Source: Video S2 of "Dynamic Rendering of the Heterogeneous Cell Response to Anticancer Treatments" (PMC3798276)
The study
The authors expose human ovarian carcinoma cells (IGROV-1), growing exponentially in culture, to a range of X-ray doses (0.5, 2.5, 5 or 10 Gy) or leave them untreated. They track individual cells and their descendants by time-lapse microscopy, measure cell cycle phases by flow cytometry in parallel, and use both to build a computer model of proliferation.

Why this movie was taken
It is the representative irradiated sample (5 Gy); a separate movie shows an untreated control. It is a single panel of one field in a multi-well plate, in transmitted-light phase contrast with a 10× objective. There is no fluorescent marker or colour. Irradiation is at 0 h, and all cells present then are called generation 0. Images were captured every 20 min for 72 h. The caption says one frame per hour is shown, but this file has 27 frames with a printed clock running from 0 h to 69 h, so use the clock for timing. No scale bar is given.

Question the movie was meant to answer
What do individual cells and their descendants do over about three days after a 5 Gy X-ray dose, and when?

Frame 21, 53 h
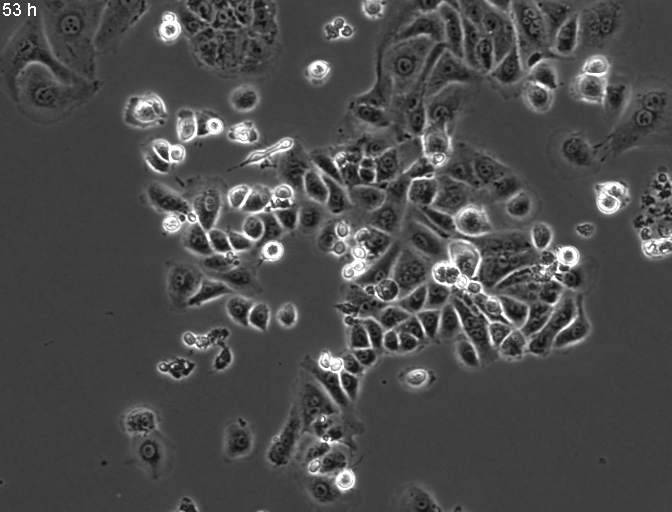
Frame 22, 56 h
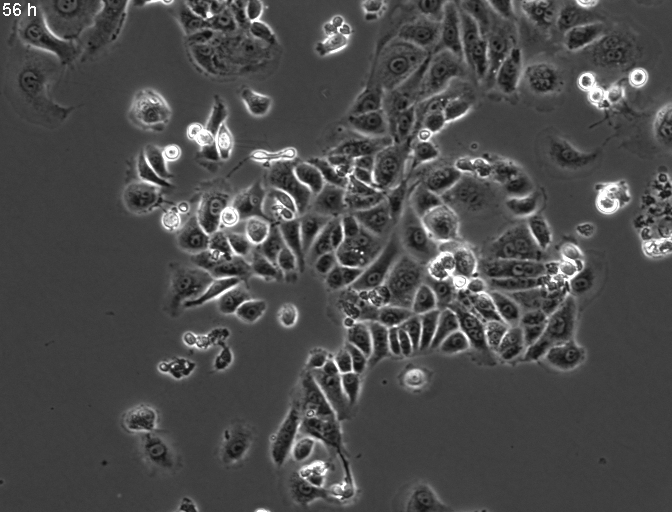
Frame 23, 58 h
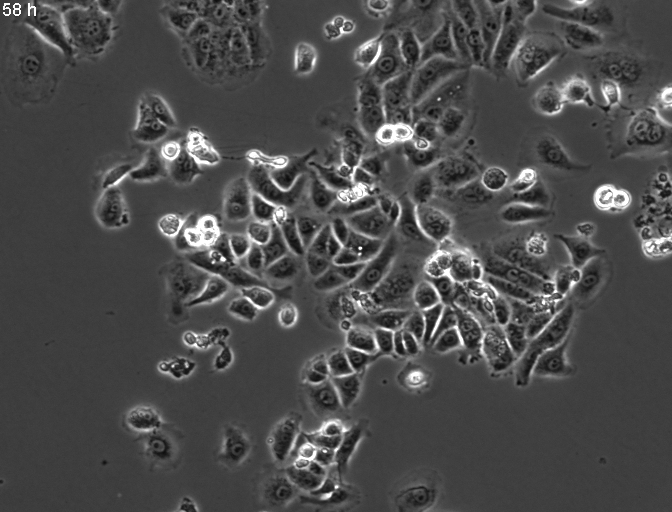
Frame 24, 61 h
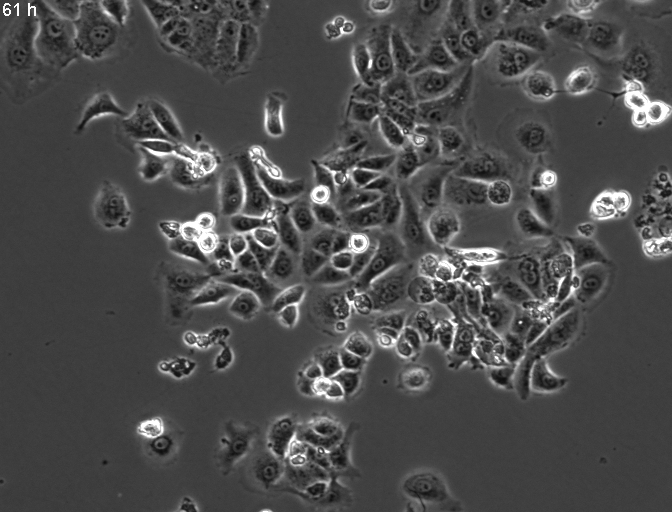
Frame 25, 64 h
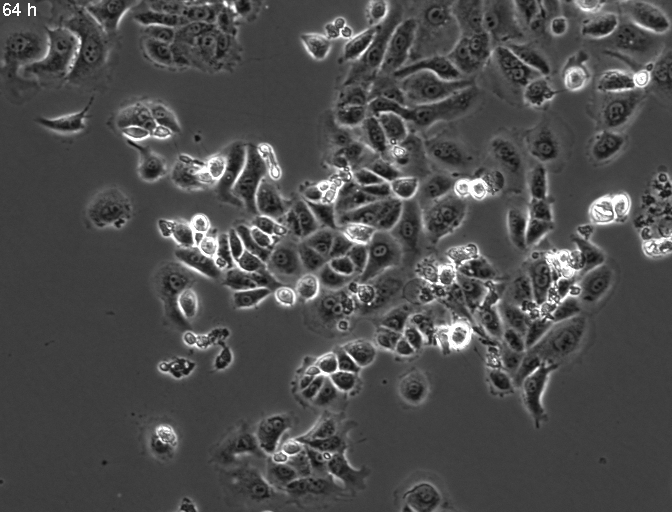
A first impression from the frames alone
A bright dumbbell (two small knobs on a narrow bar) lasts about 16 h and swings round on the living sheet. Seen: an elongated bright body with a trailing fibre at 53 h is a clean two-knobbed dumbbell at 56 and 58 h. Apparently the same object tilts by 61 h, stands roughly perpendicular to its first orientation at 64-66 h, and has its knobs closer together at 69 h. It neither spreads nor visibly fragments, and the notes do not follow it. Established: cells with damaged chromosomes can stay joined by a chromatin bridge or fail abscission, but daughters normally spread while connected. Inference: it could be a pair held by an unresolved bridge, a cell split into two cytoplasmic fragments, or a rod-like corpse carried by moving neighbours. The knobs look small for whole daughters, which favours the last two. Its persistence and rotation are unexplained.

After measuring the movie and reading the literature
One bright dumbbell persists among irradiated cells
In one field of X-rayed ovarian cancer cells, a single bright dumbbell-shaped body stays intact from 53 h to the end of the movie at 69 h while it turns and shortens, most simply as one cell that lost much of its grip on the dish, though a corpse or a joined pair of daughters is not excluded.

What cannot be tested comes first. The file samples every 2-3 h, so a division between 50 and 53 h would be missed; there is no DNA label or viability dye; and my measurement of neighbour motion failed. The cause of the shape and of the turning is therefore inference from one object.

What is seen is firm. At the upper-left edge of the central island, a bright body with two knobs and a bar is present in 7 of 7 frames from 53 to 69 h. Area and brightness stay nearly constant. The knobs approach from 31.6 to 21.5 px, and the axis turns about 105 degrees one way by 66 h and then stops. Drift and duplicated frames do not explain it. The first reader's observation holds, with the addition that the body shortens throughout.

A cell leaving its substrate pulls in its margins and leaves fibres behind. At 50 h a dark, stretched cell lies here; at 53 h there is a dumbbell with a tapered end, a trailing fibre and a dark foot. Fibres leave one knob in 4 of 7 frames. Its volume is about that of one rounded cell. One other cell in this field became a bright rod and flattened again. I therefore favour an incompletely retracted single cell, at 0.5. The known case, interphase rounding after partial loss of adhesion (PMC10165398), finishes in about 15 min, so the 16 h persistence remains unexplained.

Two rivals stand. A corpse (0.25) would also stay bright and unspread. A joined daughter pair (0.2) fits the size equally well: total area falls within the range of newborn pairs, and knobs of 13.5-15.5 px are close to the 15-16 px of one newborn pair. The first reader's preference for fragments or a corpse, on the ground of small knobs, is thus weakly founded. Against a bare thread, the bar's dark core is about 4 px and the fibres 1.5-2.5 px.

A detector that recovers the object in 6 of 7 frames finds no second one in this movie and none among 31 hits in 54 control frames. One against none says nothing about dose. The paper's figures 1-6, S1 and S2 plot population outcomes, and the passages read do not describe such a form. It is an isolated curiosity that the 20-minute originals could resolve.

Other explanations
1. Dead or dying cell carried passively, 0.25. FOR: bright, never spreads in 7 of 7 frames; death is 18-29% per generation (gen0-gen2) at 5 Gy in the paper. AGAINST: area and brightness stable and no fragmentation in 7 frames, which is only weak evidence, since some debris elsewhere in the field also stays unchanged for tens of hours (movie sheets).
2. Two daughters on an unresolved cytoplasmic or chromatin bridge, possibly re-fusing, 0.2. FOR: two similar lobes approaching; re-fusion is reported at 5 Gy; total area 468-542 px lies within the 395-667 px of the touching newborn pairs among 15 candidate shapes (some candidates are clumps, up to 1060 px); knobs of 13.5-15.5 px are near the 15-16 px of one newborn pair measured identically. AGAINST: no dividing pair seen at that spot at 50 h; the bar is about twice the fibre width; newborn pairs measured lie 17 px apart (2 pairs), the knobs 22-32 px.
3. Cytoplasmic fragments or cytofission, 0.04. No fragmenting parent seen; size is that of a whole cell.
4. Different objects in successive frames, 0.01. Smooth angle, length and brightness.

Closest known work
Nearest opened: PMC10165398: partial loss of adhesion makes interphase HeLa cells round up, leaving retraction fibres. Same: retraction with fibres outside mitosis. Differs: enzyme-triggered and complete in about 15 min. Left as new: one cell-sized body that holds a two-lobed form for at least 16 h.
PMC8505897 (opened): chromosome bridges, also in irradiated MCF10A, fall from anaphase to about 7-10% of interphase cells. Differs: labelled DNA, no dumbbell in the passages read.
PMC2645504 (opened): model of locomotion and cytofission by crawling lobes. Differs: the lobes here do not crawl.
PMC13082645 (opened): tracking of X-rayed MCF7; area and diffusion, no dumbbell in the passages read.
PMC12528419, PMC12940321 (abstracts only): actin patches at chromatin bridges.

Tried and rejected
Against my reading: volume and area also fit two newborn daughters; neighbour block matching was incoherent; the founder is not unique.
Against the first reader: the small-knob argument is weak.
Rejected measures: halo-to-halo bar width, since thin fibres give a similar spacing; first shape detector, 4 of 7, replaced by one with 6 of 7. Drift and duplicate frames are not responsible.

